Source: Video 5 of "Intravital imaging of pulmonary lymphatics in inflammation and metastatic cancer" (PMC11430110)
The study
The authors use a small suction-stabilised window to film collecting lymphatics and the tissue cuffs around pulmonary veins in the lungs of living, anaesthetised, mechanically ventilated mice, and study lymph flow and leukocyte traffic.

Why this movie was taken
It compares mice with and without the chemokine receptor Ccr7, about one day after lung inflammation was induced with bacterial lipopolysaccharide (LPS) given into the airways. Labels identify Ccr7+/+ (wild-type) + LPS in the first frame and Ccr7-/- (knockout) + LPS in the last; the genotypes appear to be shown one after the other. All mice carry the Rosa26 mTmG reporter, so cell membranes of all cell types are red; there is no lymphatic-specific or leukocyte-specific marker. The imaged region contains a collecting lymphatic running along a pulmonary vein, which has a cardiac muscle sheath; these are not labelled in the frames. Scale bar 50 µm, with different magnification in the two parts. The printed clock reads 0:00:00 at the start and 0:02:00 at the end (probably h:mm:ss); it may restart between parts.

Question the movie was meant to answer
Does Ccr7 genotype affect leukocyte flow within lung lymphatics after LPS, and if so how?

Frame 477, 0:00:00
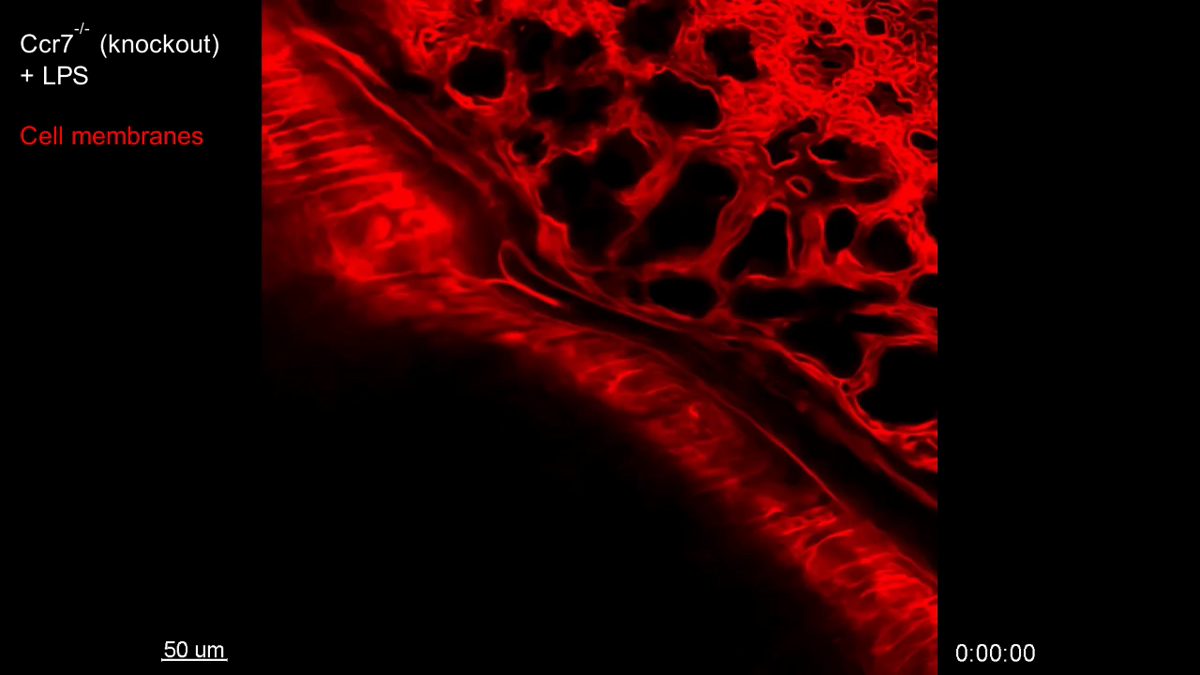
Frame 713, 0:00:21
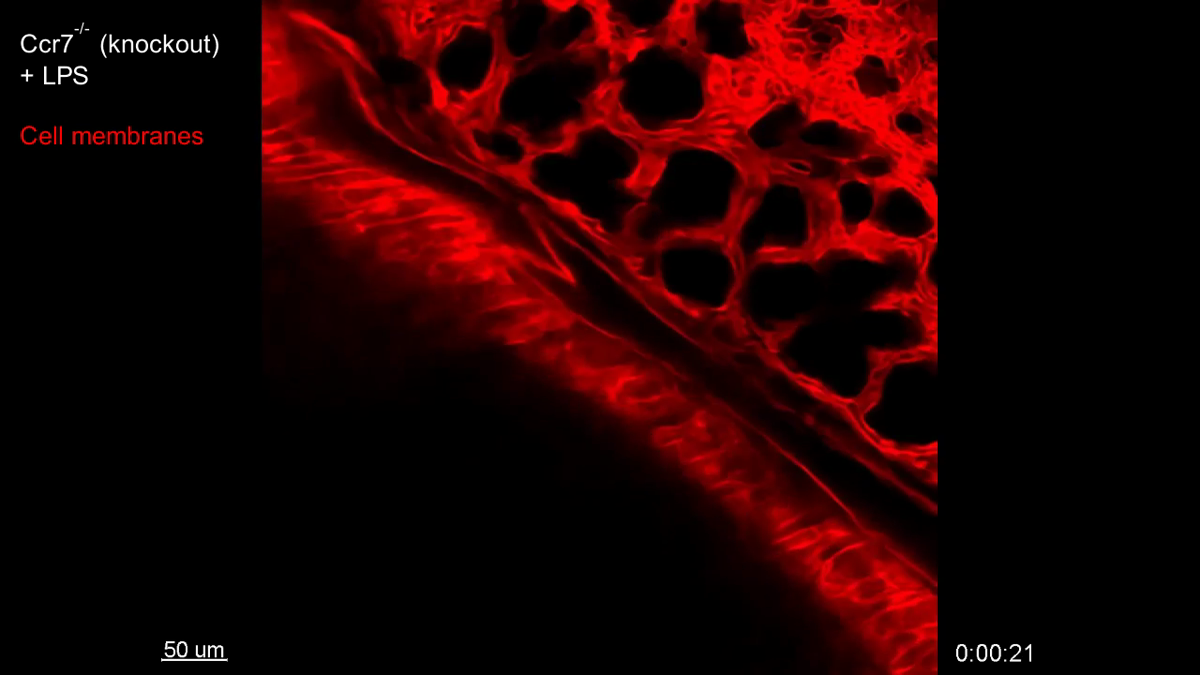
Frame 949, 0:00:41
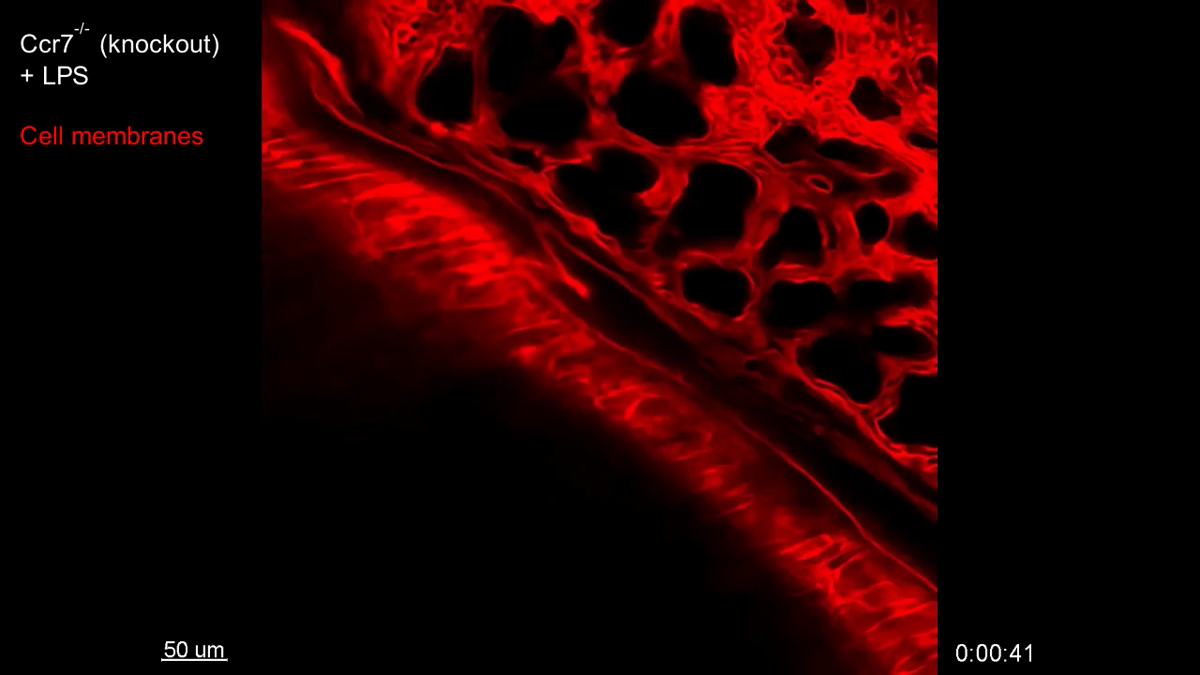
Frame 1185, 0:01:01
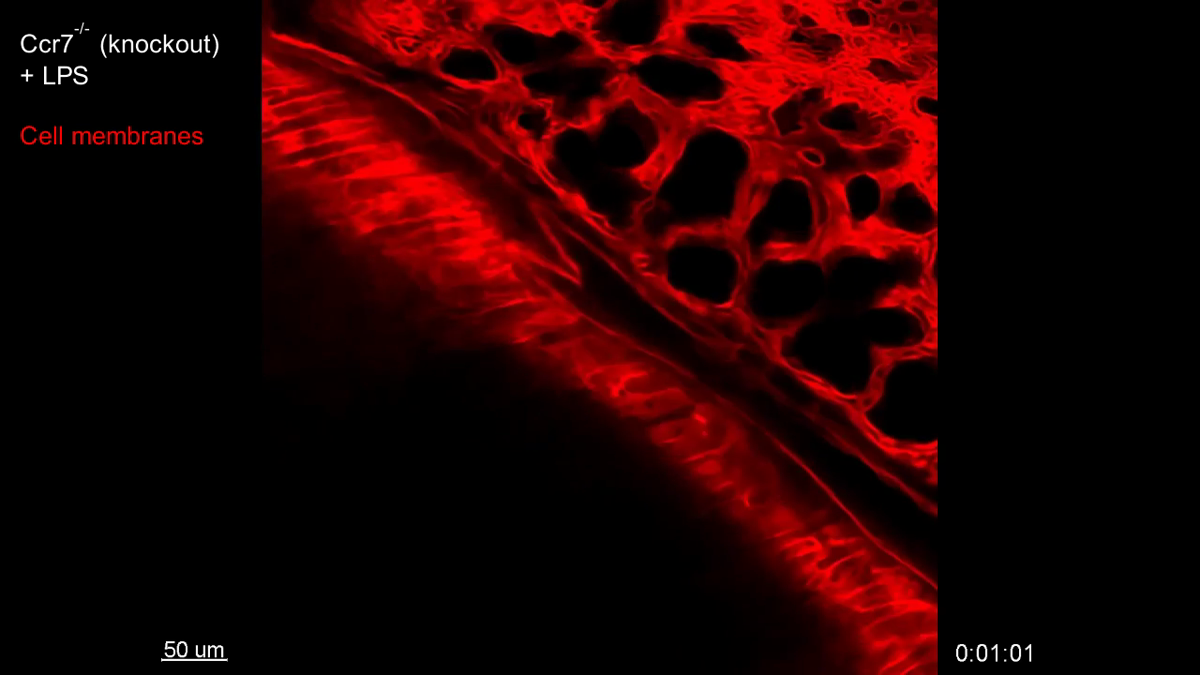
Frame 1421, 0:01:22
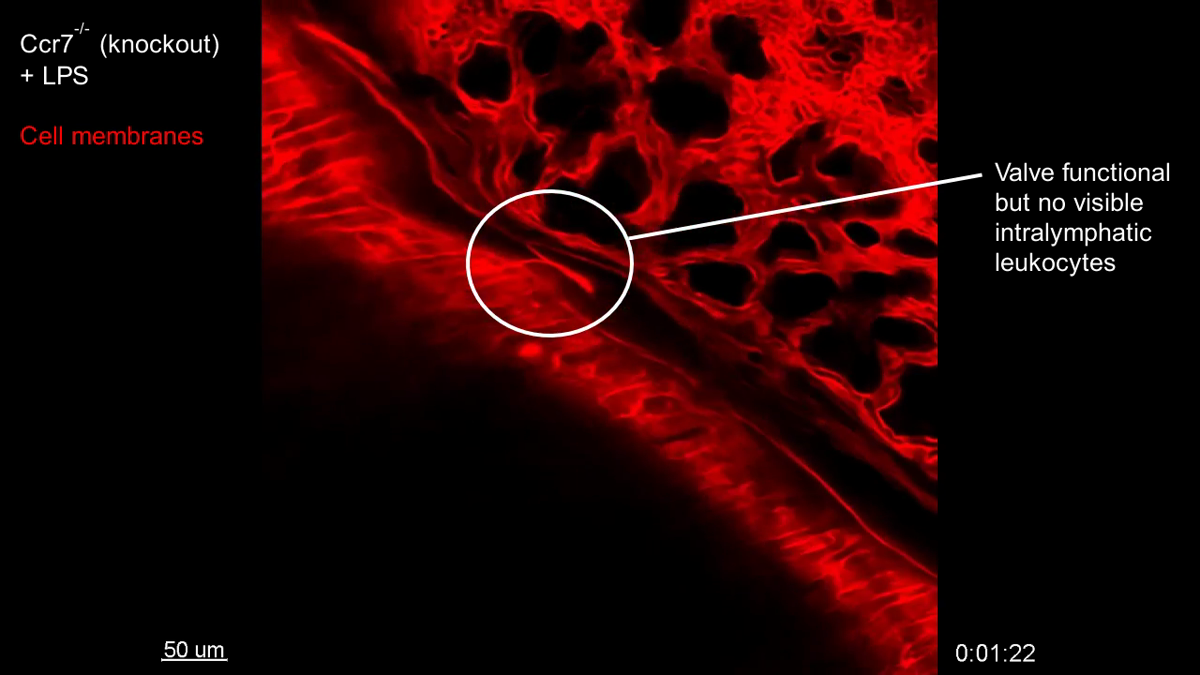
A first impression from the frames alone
Aliased scanning acts as a stroboscope and shows an ordered valve cycle: slim V, ballooned bases, collapsed single stem, V again. Seen in frames: with the displacement downstream of the valve, the leaflets form a V or stem (906, 1119). When it is level with the valve, their bases balloon into loops around a joined tip (586, 799, 1545). Once it has passed, they collapse to a single slim line in a narrow lumen (480, 1279, 1421, 1705). The order recurs. Inference: if each passage samples successive phases of a fast beat, the true leaflet movement lasts a fraction of a second, not the apparent 2 s, and ballooned bases with joined tips could be pocket filling during closure. Focus shift remains an alternative.

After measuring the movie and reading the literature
Heartbeat repeatedly reshapes a lung lymph valve
In one valve of one knockout mouse, a slow-looking cycle of valve shapes repeated in all 12 recorded passages and fits a fast heartbeat-like event sampled a little later in each scan; much of the thin 'collapsed' look is scan distortion, while the swollen leaflet bases could be real loading of a closed valve or a change of focus.

First, what could not be tested: there is no independent heartbeat signal, no full-rate sequence and no volume data, and I did not sort valve shape by ventilator phase. The cause is therefore inferred, and all counts concern one valve in one mouse.

This collecting lymphatic lies against the muscular sleeve of a pulmonary vein, so its valve is exposed to the heartbeat as well as the ventilator. The first reader saw an ordered set of valve shapes as a displacement passed. The order is there: looped leaflet bases around a joined tip, followed by a slim shallow line, in 12 of 12 passages, with a V or stem beforehand in the 11 where that part was recorded (by eye).

The slow displacement behaves as a fast repeating event sampled by a row scanner. In 11 fitted passages its speed fell from about 26 to 20 rows per kept frame while the interval lengthened from about 27 to 36, and their product stayed at 724 +/- 19 rows. A wave creeping along tissue has no reason to do that. Downward bands in two other recordings might be the same effect or flowing leukocytes, so I do not count them. One kept frame advances the event by about a thirtieth of its cycle, so the balloon and slim stages last a small fraction of one beat. Absolute heart rate stays open because displayed scans may be duplicated.

Row scanning also bends the picture. Undoing the row-by-row shift estimated from neighbouring alveoli brings the later slim frames close to resting form (0.72 to 0.91 at +3 and +4; quiet 0.96), but early slim frames remain different (0.83 and 0.80 at +1 and +2). Balloon frames reach only 0.77-0.83, and loops remain in 5 of 5 passages displayed. Against reading this as true bowing, the alveolar fit is weaker in these frames, membranes sharpen and muscle texture changes. Real back-loading and a shift of focal plane are nearly equally likely.

V and stem alternate between passages too, so they are not beat stages. No open gap was noticed, so this is not a demonstrated open-close cycle. Rounded bases with joined tips occur in Video 2, phase untested; the full sequence was seen in none of four other movies, which were only partly viewed.

The preprint scores valves as open or closed, and Fig 4 shows only leukocytes for this experiment. The journal version raises cardiac drive and motion artefact in words. Overlapping leaflets under adverse pressure are known ex vivo (PMC10915029). What is left is a beat-like leaflet sequence in a living lung, part of it distortion. Fast phase-sorted volumes with an electrocardiogram would decide.

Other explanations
Rigid valve moved through the focal plane: for, sharper membranes and changed muscle texture during passages; against, orderly loops with tips remaining joined. About 40% as main cause of the balloon; not excludable in one plane.
Raster distortion alone: accounts for the later slim stage, not shown to account for loops; the weaker fit during passages leaves some room. About 10-15% for the whole cycle.
A real slow contraction wave along vein or lymphatic: does not predict the constant product of speed and interval in scan rows. About 5%.
Ventilation drives the cycle: the source reports valves following a 125/min ventilator at steady state. It may explain the V/stem alternation (untested; only weak spectral power near 0.32-0.34 cycles per kept frame), but does not itself predict locking to the sweep.
Forward opening: no gap between tips was noticed, by eye only.

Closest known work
Nearest opened: PMC11837973 (passages only), the journal version of the same study: suggests cardiac motion as a driver and states motion artefacts. Left as new: an ordered leaflet-shape sequence locked to the sweep in one valve, and the finding that part of it is scan distortion.
PMC11430110 (source, opened): open/closed traces only.
PMC10915029 (opened, passages): isolated lymphatic valves whose leaflets tightly overlap under adverse pressure, with prominent sinuses; similar closed geometry, but ex vivo, not lung, not heartbeat.
Search listings only, not opened: PMC10044971 (model of leaflet apposition at closure), PMC4428079 and PMC7187339 (motion artefacts in intravital microscopy).

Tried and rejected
Horizontal-shift kymograph: noisy, replaced by row decorrelation. First sweep fit failed on undefined values, rerun. TV-L1 flow gave no output, replaced by row matching. Sweep direction in other recordings as support for aliasing: withdrawn, flowing cells not excluded. Heart rate left open: about 700/min if every file frame is a new scan, about 353/min if each scan is shown twice (wild-type clock steps 0.171 s per frame, knockout 0.086 s); duplication could not be checked with every 4th frame. A sampled Video 1 ventilator-pause stretch showed little valve change, so it gives no support for cardiac valve motion there.

